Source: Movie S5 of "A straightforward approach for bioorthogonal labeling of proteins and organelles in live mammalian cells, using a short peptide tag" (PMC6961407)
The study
The authors designed a short peptide tag (14 residues, HA epitope plus a linker and one non-canonical amino acid, BCN-Lys) placed at the N-terminus of proteins. A tetrazine-conjugated dye can react with BCN-Lys in living cells. They test the tag on markers of different organelles.

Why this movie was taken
It is one of a set of live recordings, one or more per organelle marker. A COS7 cell expresses tagged CD63, used as a marker of multivesicular bodies (MVBs), and was labelled with TAMRA-tetrazine about 48 h after transfection. One channel, shown in grey: TAMRA fluorescence. Earlier work reports that this type of labelling can also give non-specific signal in the nucleus. Spinning-disk confocal, 37 °C; each frame is a maximum projection of 20 z-slices. No drug treatment is stated. The printed clock runs from 0 to about 5 min 8 s; the caption gives 0.4 s intervals, which does not clearly match the clock and frame count, so use the clock. Scale bar 10 µm.

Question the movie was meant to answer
Where in the cell is the TAMRA signal, and how do the labelled structures behave over time?

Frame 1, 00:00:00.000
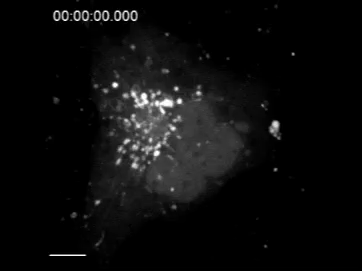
CD63 is a four-pass membrane protein of late endosomes, multivesicular bodies (MVBs) and lysosomes, some of it sorted onto vesicles budding into the lumen. Both its ends face the cytosol, so TAMRA-tetrazine must cross the plasma membrane to reach BCN-Lys on the N-terminal tag. In other mammalian cells, dynein draws these organelles along microtubules toward the centrosome beside the nucleus, kinesins carry them outward, and they fuse, divide and exchange cargo on contact. The movie tests whether tagged CD63 marks such compartments and whether they still move.

At the start, the cell holds most of its labelled compartments in a crowd beside the nucleus, with a few scattered toward the periphery, the distribution expected of MVBs and late endosomes. They range from small puncta to bodies about 1–2 µm across. The brightest mass is probably several organelles touching or overlapping in the projection. A few faint rings suggest label on a limiting membrane, and short threads near the nucleus and at the lower cell margin may be tubular carriers.

The large, lobed nucleus carries a weak diffuse signal, probably the known non-specific labelling; puncta over it may lie above or below. Bright particles beyond the visible cell margin cannot be assigned to this cell's MVBs. A single frame cannot show motion.

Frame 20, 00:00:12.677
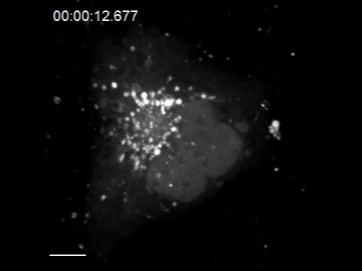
The cell is actively transporting a minority of its CD63 organelles while the perinuclear crowd mostly jostles in place. At the upper edge of the nucleus, an elongated carrier lies beside a round body for about 8 s, then appears about 3 µm farther outward, beyond it. Such a pause and run, near 0.8 µm/s, suits kinesin pulling on a microtubule better than diffusion; the round body only creeps outward by about 1.5 µm. Other organelles travel inward: a punctum below the crowd shifts about 2 µm toward it, mostly in the first 4 s, then slows, and a close pair above the crowd separates and approaches it, probably drawn by dynein. The thread at the lower margin runs outward: at 4 s it is a 2 µm streak about 3 µm farther along, and by 8 s a compact punctum about 3 µm beyond that. These steps follow one path, so this is probably one stretched carrier that recoiled.

Some puncta over the nucleus change position while its diffuse signal stays steady, as expected of organelles above or below it. Most particles outside the cell barely move, arguing against stage drift.

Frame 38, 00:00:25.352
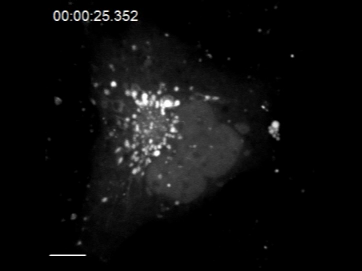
The cell is loosening the lower edge of its perinuclear crowd while still drawing other CD63 organelles in. On the side away from the large row of bodies, elongated organelles separate and spread outward; one appears to shift about 2 µm from its neighbours over the interval. This slow, stepwise advance probably reflects short kinesin runs broken by pauses or opposing dynein. A faint, straight thread below them has become more distinct, perhaps a tubule pulled along a microtubule.

Above the crowd, a punctum continues inward by about 3 µm, mostly within 8 s, and joins its edge; fusion is not resolved. At the upper nuclear edge, the elongated carrier has largely stalled after its run, while the round body behind it creeps about 1 µm outward, trailing a faint arched thread.

Persistent rings in and beside the crowd strengthen the case for label on limiting membranes of swollen endosomes. Particles outside the cell now share a roughly 0.4 µm shift, so slight drift does occur, and smaller displacements should not be read as transport.

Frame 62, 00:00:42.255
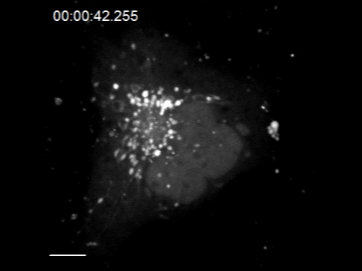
The cell keeps long moves confined to a few CD63 organelles, and not all of them point toward or away from the crowd. Near the lower margin, a peripheral punctum, probably the carrier that ran outward at the start, stays in place for about 8 s, then moves sideways in two steps, some 3 µm in total, and ends as a streak about 2–3 µm long. A motor has probably engaged and stretched it along a microtubule, though movement during the z-stack could also elongate it. Above the crowd, a body covers about 2 µm inward in the first 4 s, then rests, and the bright isolated body beside it moves inward by nearly 1 µm, mostly after 34 s.

At the crowd's lower edge, organelles string out, leave a small group apart by about 34 s, then largely close the gap. The loosening noted earlier is thus partly reversible, as expected if opposing motors or tethers compete. One large body in the upper row edges outward by about 1 µm, opening space below it; fission cannot be distinguished from separation of touching organelles.

Both organelles at the nuclear edge remain stalled. Particles outside the cell barely shift, so drift does not explain these moves.

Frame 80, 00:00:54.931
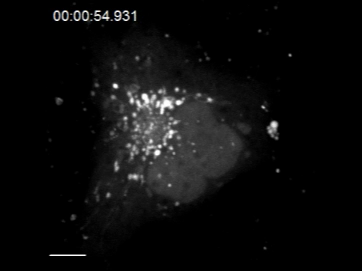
The cell is again sending CD63 bodies outward from the lower edge of its perinuclear crowd. They string into a chain by about 46 s, and by 50 s the outermost group has broken away, leaving a gap of several micrometres. This reopening strengthens the case for competing motors or tethers. Two neighbouring elongated bodies also slide about 3 µm outward, fastest in the first 4 s, and end closely apposed; fusion is not resolved. Beaded threads appear beyond them, probably tubular carriers or organelles aligned along microtubules.

Meanwhile, the cell carries other puncta inward. One above the crowd moves about 3 µm, mostly between 46 and 50 s, consistent with a dynein-driven run. Another below approaches by about 2.5 µm, mostly by 50 s.

The lower-margin streak is lost; a compact punctum about 2–3 µm away may be that carrier, relaxed or seen at another angle. At the upper nuclear edge, the elongated carrier draws back against the round body by 46 s and is gone by 55 s, when a punctum stands about 4 µm nearer the crowd on the arched thread. It has probably run back past the round body, which stays stalled and is the nuclear-edge carrier from here on. Most particles outside the cell remain nearly still, so drift cannot explain these opposing moves.

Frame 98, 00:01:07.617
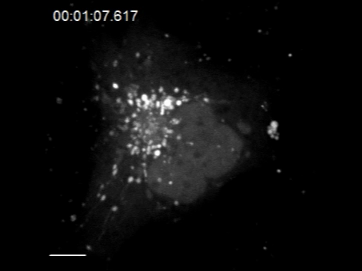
The cell resolves the group that left the crowd into separate compartments. Its fused-looking bar shortens by 59 s, and by 63 s two round CD63 bodies stand apart, about 2 µm between centres. This looks more like touching organelles coming loose than fission, since no narrowing neck is seen. A beaded thread now lines the nuclear edge between crowd and pair, probably small carriers sharing one microtubule track.

Farther out, the cell sends a carrier toward the lower margin. A streak roughly 4 µm long appears at 63 s; by 67 s a compact punctum sits near its outer end, with a faint straight thread beyond. This suits a fast run or a stretched tubule that recoiled, though its origin is unclear. A marginal punctum also advances outward by almost 3 µm, mostly after 59 s.

The stalled nuclear-edge carrier slips back about 1 µm after 59 s, so its motors can still reverse. Most particles outside the cell remain in place.

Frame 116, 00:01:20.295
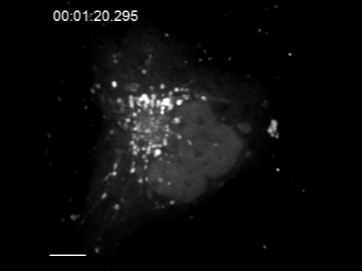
The cell reverses part of its recent outward traffic, showing that CD63 bodies which left the crowd can be recalled. Of the two bodies that came apart, one returns about 2.5 µm toward the crowd, mostly between 72 and 76 s, then stops, while its partner stays put. This independence supports touching organelles, each with its own motors and tethers; dynein probably gained the upper hand on one.

Above the crowd, a punctum travels about 5 µm inward, mostly by 76 s, probably on a microtubule leading to the perinuclear region. Small carriers farther out also approach the elongated pair at the crowd's outer side, and by 80 s a thin thread roughly 3 µm long reaches it. A stretched tubule or a carrier caught moving would look alike, and fusion is not resolved.

A lower-margin punctum moves about 2 µm sideways between 72 and 76 s, so peripheral traffic is not purely radial. In the upper row, several separable bodies curve round a dark gap, so this is not a single swollen endosome outlined by its membrane. The nuclear-edge carrier slips back a further 0.7 µm. Most particles outside the cell shift by at most 0.4 µm.

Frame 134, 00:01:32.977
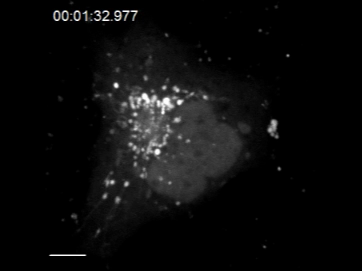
The cell reverses the recall just seen. Below the crowd, a rounded CD63 body, probably the one drawn back, lingers and elongates by 84 s, edges outward about 1 µm by 89 s, then covers over 3 µm in the last 4 s. This pause and run, near 0.8 µm/s, suits kinesin overcoming dynein or a tether.

The elongated pair farther out also advances by roughly 2–4 µm. By 89 s its members look like parallel streaks, one about 3 µm long; by 93 s they are compact and side by side, so they apparently did not fuse. Pulling along microtubules or movement during the z-stack could cause the stretch.

The lower-margin carrier travels oppositely, about 5 µm inward and mostly by 84 s, probably dynein-driven. Faint straight threads there line up with several bodies, suggesting shared tracks or long membrane tubules.

A ring beside the crowd persists, again fitting limiting-membrane label. Most particles outside the cell stay put, two shifting by about 0.5 µm.

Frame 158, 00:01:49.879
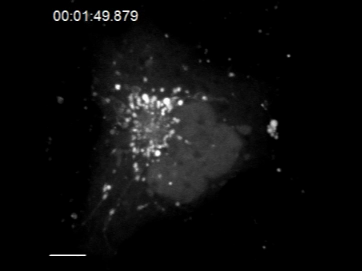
The cell now sends one CD63 carrier on the longest outward run so far and pulls other organelles back. From the thread above the nucleus, a streak appears about 5 µm farther out by 97 s, gains about 5 µm more by 101 s, then slows and rounds up. If it is one carrier, its speed of just over 1 µm/s suits kinesin on a microtubule. It is elongated only while fast, which fits blur during the z-stack or stretching.

Near the lower margin, a carrier waits until 97 s, then probably travels over 10 µm inward and sideways beneath the nucleus, suggesting dynein or a track that does not point at the crowd. A neighbouring body moves outward by about 3–4 µm, with a thin curved thread beyond it.

The body that had just run outward is apparently recalled: nearly 3 µm by 97 s, then more slowly, joining a short chain below the crowd. The nuclear-edge carrier stays stalled, and outside particles shift only about 0.4 µm.

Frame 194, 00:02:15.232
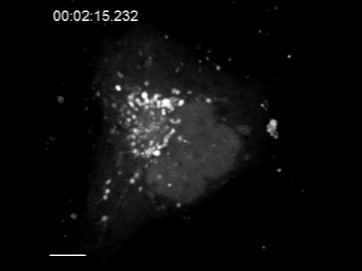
The cell again sends part of the chain below the crowd outward, while a neighbouring carrier shows how readily direction reverses. The chain's bodies only jostle until about 127 s, then shift outward by roughly 3 µm by 131 s, reopening the gap; bursts after long pauses suit a tether release or kinesin gaining over dynein. Farther out, a body leaves two neighbours, moves about 3 µm inward by 127 s, pauses, and returns nearly the same distance in the last 4 s. This out-and-back path suggests opposing motors on one organelle and track.

Above the upper row, puncta converge on a body by 122 s, probably forming the finger that later shortens back into the row; docking or fusion is unresolved.

The earlier long-distance runner waits until 118 s, then probably backtracks about 4 µm obliquely and stops by 127 s. The nuclear-edge carrier creeps outward about 1 µm, then stalls. Drift stays near 0.3 µm.

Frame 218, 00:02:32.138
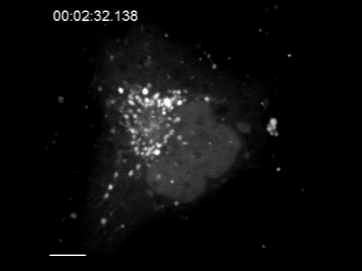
The cell recalls the CD63 bodies it had just sent outward, again in bursts rather than at a steady pace. Of the pair below the crowd, one creeps inward while its neighbour goes in, slips out about 1 µm by 148 s, then returns about 2 µm by 152 s. Farther out, the inner body of the short chain first drifts outward against its neighbour, then runs more than 2 µm inward in the last 4 s. Such reversals fit dynein regaining control from kinesin, organelle by organelle.

Against this trend, a punctum beside the pair vanishes after 139 s and a spot appears about 8 µm farther out by 144 s. If it is one carrier, it moved near 2 µm/s, but its identity is uncertain. A punctum with faint threads later lies near the lower margin.

The crowd still surrounds a hazier centre, perhaps CD63 in the Golgi or unresolved small endosomes. The nuclear-edge carrier stays stalled; particles outside shift only about 0.3 µm.

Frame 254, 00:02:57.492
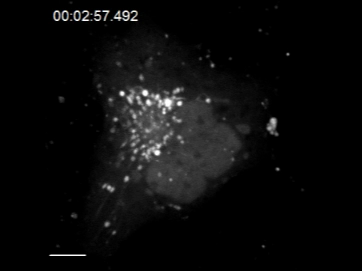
The cell switches from recall back to sending CD63 bodies outward, and releases some from several sides of its crowd. Below it, one body stretches into a streak by 156 s, becomes compact again about 4 µm farther out by 161 s, rests until 169 s, then slips back about 2 µm. Its neighbour first moves inward, pauses, then disappears after 169 s as the pair farther out becomes a trio. If it joined them, it ran about 5 µm in 4 s, a speed that suits kinesin; the three stay distinguishable, so fusion is not shown.

After 169 s, a body on the crowd's outer flank moves outward by about 2.5 µm. A punctum above leaves by about 3 µm overall, and bodies at the lower outer edge become elongated and point outward, probably pulled along radiating microtubules.

The nuclear-edge carrier remains stalled beside a faint arched thread, perhaps a bent membrane tubule that helps tether it. Particles outside shift by at most 0.5 µm.

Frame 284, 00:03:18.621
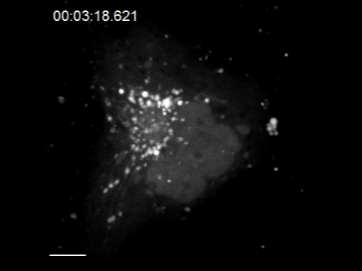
The cell unpacks the trio below its crowd into a line. The clustered bodies start to spread by 182 s and by 190 s form a roughly 4 µm row pointing toward the crowd, which persists. This confirms they had touched without fusing, and suggests a shared microtubule or bundle. The body nearer the crowd meanwhile creeps about 2 µm inward over some 17 s, far slower than the earlier runs, so its motors probably work against each other or a tether.

Near the lower margin, one punctum moves about 5 µm inward, fastest between 186 and 190 s, while its larger neighbour follows only after 194 s. Under the nucleus, a streak slips back about 2.5 µm and rounds up by 182 s; by 186 s a similar body stands over 5 µm away in the opposite direction, then rests. If it is one carrier, it reversed and ran at about 1.3 µm/s, as kinesin could drive it. Another runs nearly 3 µm along the upper periphery, elongating midway.

On the crowd's outer flank, a curved thread about 5 µm long appears by 190 s, probably a pulled tubule. The nuclear-edge carrier stays stalled; outside particles shift up to 0.5 µm.

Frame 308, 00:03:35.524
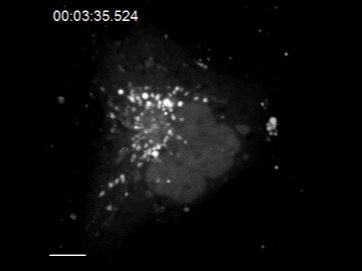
The cell feeds another CD63 body into the row below its crowd. The body nearest the crowd, which had been creeping inward, turns round, slips outward by about 1 µm until 211 s, then gains about as much again in the last 4 s and joins the row. The outermost member advances by about 1 µm. Kinesin has probably regained control on a shared track, and the four bodies stay distinct.

Farther out, the larger lower-margin body is drawn inward by about 3 µm, mostly after 211 s. Beyond it, thin curved threads now stand out, probably tubules pulled along microtubules. A faint carrier resting below the nucleus starts along the lower margin after 207 s and covers nearly 7 µm by 215 s, a steady run near 0.8 µm/s.

The upper peripheral runner slips back about 1 µm by 203 s, pauses, then backtracks over 4 µm more and ends as a beaded streak, as a stretched or dividing carrier or a moving one would look.

A small punctum travels nearly 3 µm toward the nuclear-edge carrier, mostly in the first 4 s, and stops near the inner foot of the arched thread, which flattens but persists. The nuclear-edge carrier hardly moves. Outside particles shift up to 0.5 µm.

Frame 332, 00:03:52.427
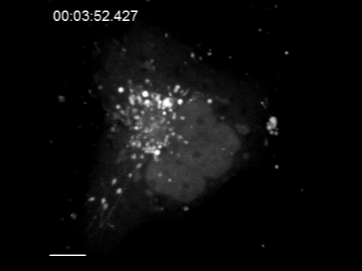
The cell breaks up the row below its crowd by moving each CD63 body on its own schedule. The innermost member slips past its neighbour, advancing almost 3 µm outward by 220 s and over 1 µm more by 224 s, then backs up about 1 µm. Overtaking makes a single shared microtubule less likely than I suggested; a bundle or parallel tracks fits better. The two outer members continue outward, one by nearly 5 µm, mostly after 220 s.

A small punctum goes the other way. It waits until 220 s, then covers over 5 µm inward, mostly by 228 s, and elongates on the way, as dynein-driven transport would look. A long straight thread now leads outward from the body that overtook, perhaps a tubule or tubules along its track.

The upper peripheral streak gathers into one compact body about 3 µm farther along by 220 s, so it was a single carrier stretched or caught moving rather than one dividing. It stops beside a particle that has not moved. The faint carrier on the lower margin runs on for over 6 µm by 224 s, which makes about 13 µm with few pauses, far more persistent than the bodies in the row.

The nuclear-edge carrier creeps about 1 µm outward. Most outside particles shift only about 0.3 µm.

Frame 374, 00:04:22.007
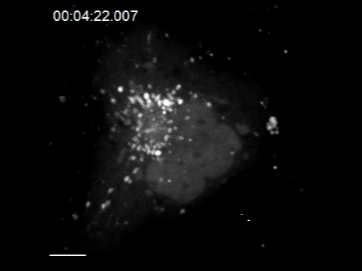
The cell recalls the CD63 body that overtook its neighbour, and a small carrier joins it on the way. The body creeps inward in small steps, with one brief backslip, for almost 4 µm by 262 s, well below the speed of the earlier runs. A punctum coming outward meets it by 241 s, and the two then stay side by side for about 20 s. They probably touch or are tethered, without fusing, while dynein works against kinesin. The straight thread behind the body fades, perhaps a tubule retracting.

Farther out, two bodies converge by 245–254 s as one moves outward and the other inward. By 262 s only one remains there, and a body farther out has gained a partner, so one probably ran back outward by about 3 µm. The outermost body meanwhile leaves the rest, moving nearly 3 µm outward by 254 s. A streak about 3 µm long also appears in the upper periphery, a moving carrier or stretched tubule.

The nuclear-edge carrier slips back almost 1 µm by 241 s, then slides about 1 µm along the nuclear edge after 258 s, no nearer the crowd. Two sharp specks outside the cell appear only at 262 s, so they are not evidence of vesicle release. Outside particles shift up to 0.5 µm.

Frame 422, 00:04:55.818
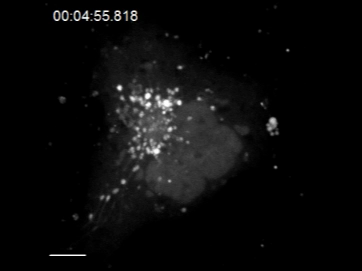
The cell keeps shuttling most CD63 bodies below its crowd both ways, but it does export one. The outermost body runs about 4 µm farther out by 270 s, near 0.5 µm/s, and stays there to the end of the interval, as kinesin winning for longer would look. The body nearest the crowd creeps inward by almost 2 µm by 283 s, then slips back about 1 µm. The one beyond it goes outward, inward, then outward again. Between them and the outermost, a body drops over 2 µm to join its outer neighbours by 270 s, yet by 296 s the row is spaced out again, so for these bodies the motor balance favours neither direction for long.

A straight thread trails the recalled body from about 275 to 283 s and is mostly lost by 287 s, probably a tubule drawn out and retracted. Others now fan toward the lower margin, likely along microtubules.

In the upper periphery a punctum moves inward almost 4 µm in small steps, much slower than the earlier dynein-like runs. The nuclear-edge carrier creeps about 1.4 µm outward. The sharp specks vanished within 4 s, supporting an artefact; outside particles shift up to 0.7 µm.

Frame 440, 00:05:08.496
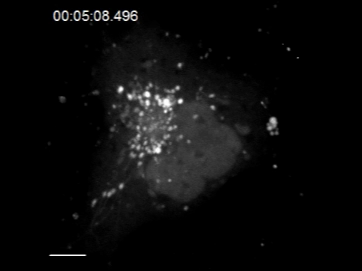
The cell draws the outer CD63 bodies back toward its crowd, while one inner body moves against them, so the row below packs together instead of leaving. The outermost body barely creeps until 300 s, then runs about 3.5 µm inward, at roughly 0.5 µm/s at first, and joins the row's end, as dynein taking hold would look. The pair ahead of it shifts inward by about 1 µm, while the row's innermost member goes outward by about 1.5 µm. The members remain distinct, so fusion is not shown. The body nearest the crowd advances about 2 µm and almost reaches it.

At the upper nuclear edge, a punctum runs outward past the stalled carrier's inner side, by about 1 µm to 304 s and 2 µm more by 308 s, so traffic continues on both sides of the nucleus. The stalled carrier stays put.

After five minutes the crowd and diffuse nuclear signal persist: tagged CD63 still marks motile, probably late endosomal compartments. The bulk has not been redistributed, though more bodies now sit below the crowd than at the start. Outside particles shift up to 0.4 µm.

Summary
The cell keeps most tagged CD63 in late endosome-like compartments crowded beside the nucleus, and shuttles a minority along what are probably microtubules. Dynein presumably pulls them inward and kinesin outward. Typical runs cover 2–5 µm in a few seconds, separated by pauses and reversals. By 50–63 s the crowd's lower edge sheds bodies that separate. One is recalled by 76 s and runs outward again by 93 s. A few carriers go much farther: at 93–110 s one runs about 11 µm outward above the nucleus and another about 13 µm inward beneath it, both near 1 µm/s, and at 207–224 s a faint one covers about 13 µm along the lower margin. From 182 s bodies line up in a row that breaks apart by 228 s and packs together again at 308 s. Touching bodies usually separate again, and no fusion or fission was resolved. A round body at the upper nuclear edge makes no long run: it creeps out about 3 µm by 55 s, slips back, and ends about 5 µm from its start. The crowd persists, but the region below it holds about 4% of the granular signal in the first half minute, over 10% around 100 s and about 9% at the end, so a small group is redistributed while the bulk stays.

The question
The movie answers this partly. It clearly shows where the signal is: TAMRA marks puncta and bodies crowded beside the nucleus, others toward the periphery, and a diffuse nuclear signal (0, 135 and 308 s). The same study's Lamp1 and Exo70 recordings also show nuclei brighter than the cytoplasm, which supports a source other than CD63. It also clearly shows that the compartments are motile in both directions, with pauses (0 to 55 s, 84–93 s, 270–308 s). Particles outside the cell shift too little to explain the runs. It does not prove that the bodies are MVBs. Rings suggest limiting membrane, but internal vesicles are unresolved and there is no second marker. Volumes about 4 s apart make many identities uncertain, and without drugs the motors and tracks remain inferred. It is one cell.

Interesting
1. CD63 bodies repeatedly use one corridor below the crowd, where faint threads fan toward the margin (55, 215, 308 s). In COS-7 cells expressing NPC1, late endosomes and lysosomes send similar slender tubules toward the periphery, and these need microtubules (PMC10203878). The threads here may be the same kind of tubule. I am fairly sure of the corridor, less sure of the threads. Test: image a microtubule marker alongside faster single-plane CD63, then add nocodazole.

2. The crowd surrounds a hazier centre (135, 215, 308 s). It could be CD63 in the Golgi, small endosomes around the centrosome, or out-of-focus blur. The haze is clear, its identity is not. Test: co-label Golgi, recycling endosomes and centrosome, and block protein synthesis to see whether newly made CD63 drains away.

3. The diffuse nuclear signal leaves a few small darker patches that keep their places from start to end. If they are nucleoli, this is the reverse of earlier work, where the background from amino acid bound to the nuclear synthetase or tRNA was strongest in nucleoli (PMC5215487). So either the patches are something else, or the background here has another make-up, for example a differently located synthetase or free amino acid. I am fairly sure of the patches; the cause is a guess. Test: add a nucleolar marker, and repeat labelling without the CD63 construct, and without the synthetase or tRNA.

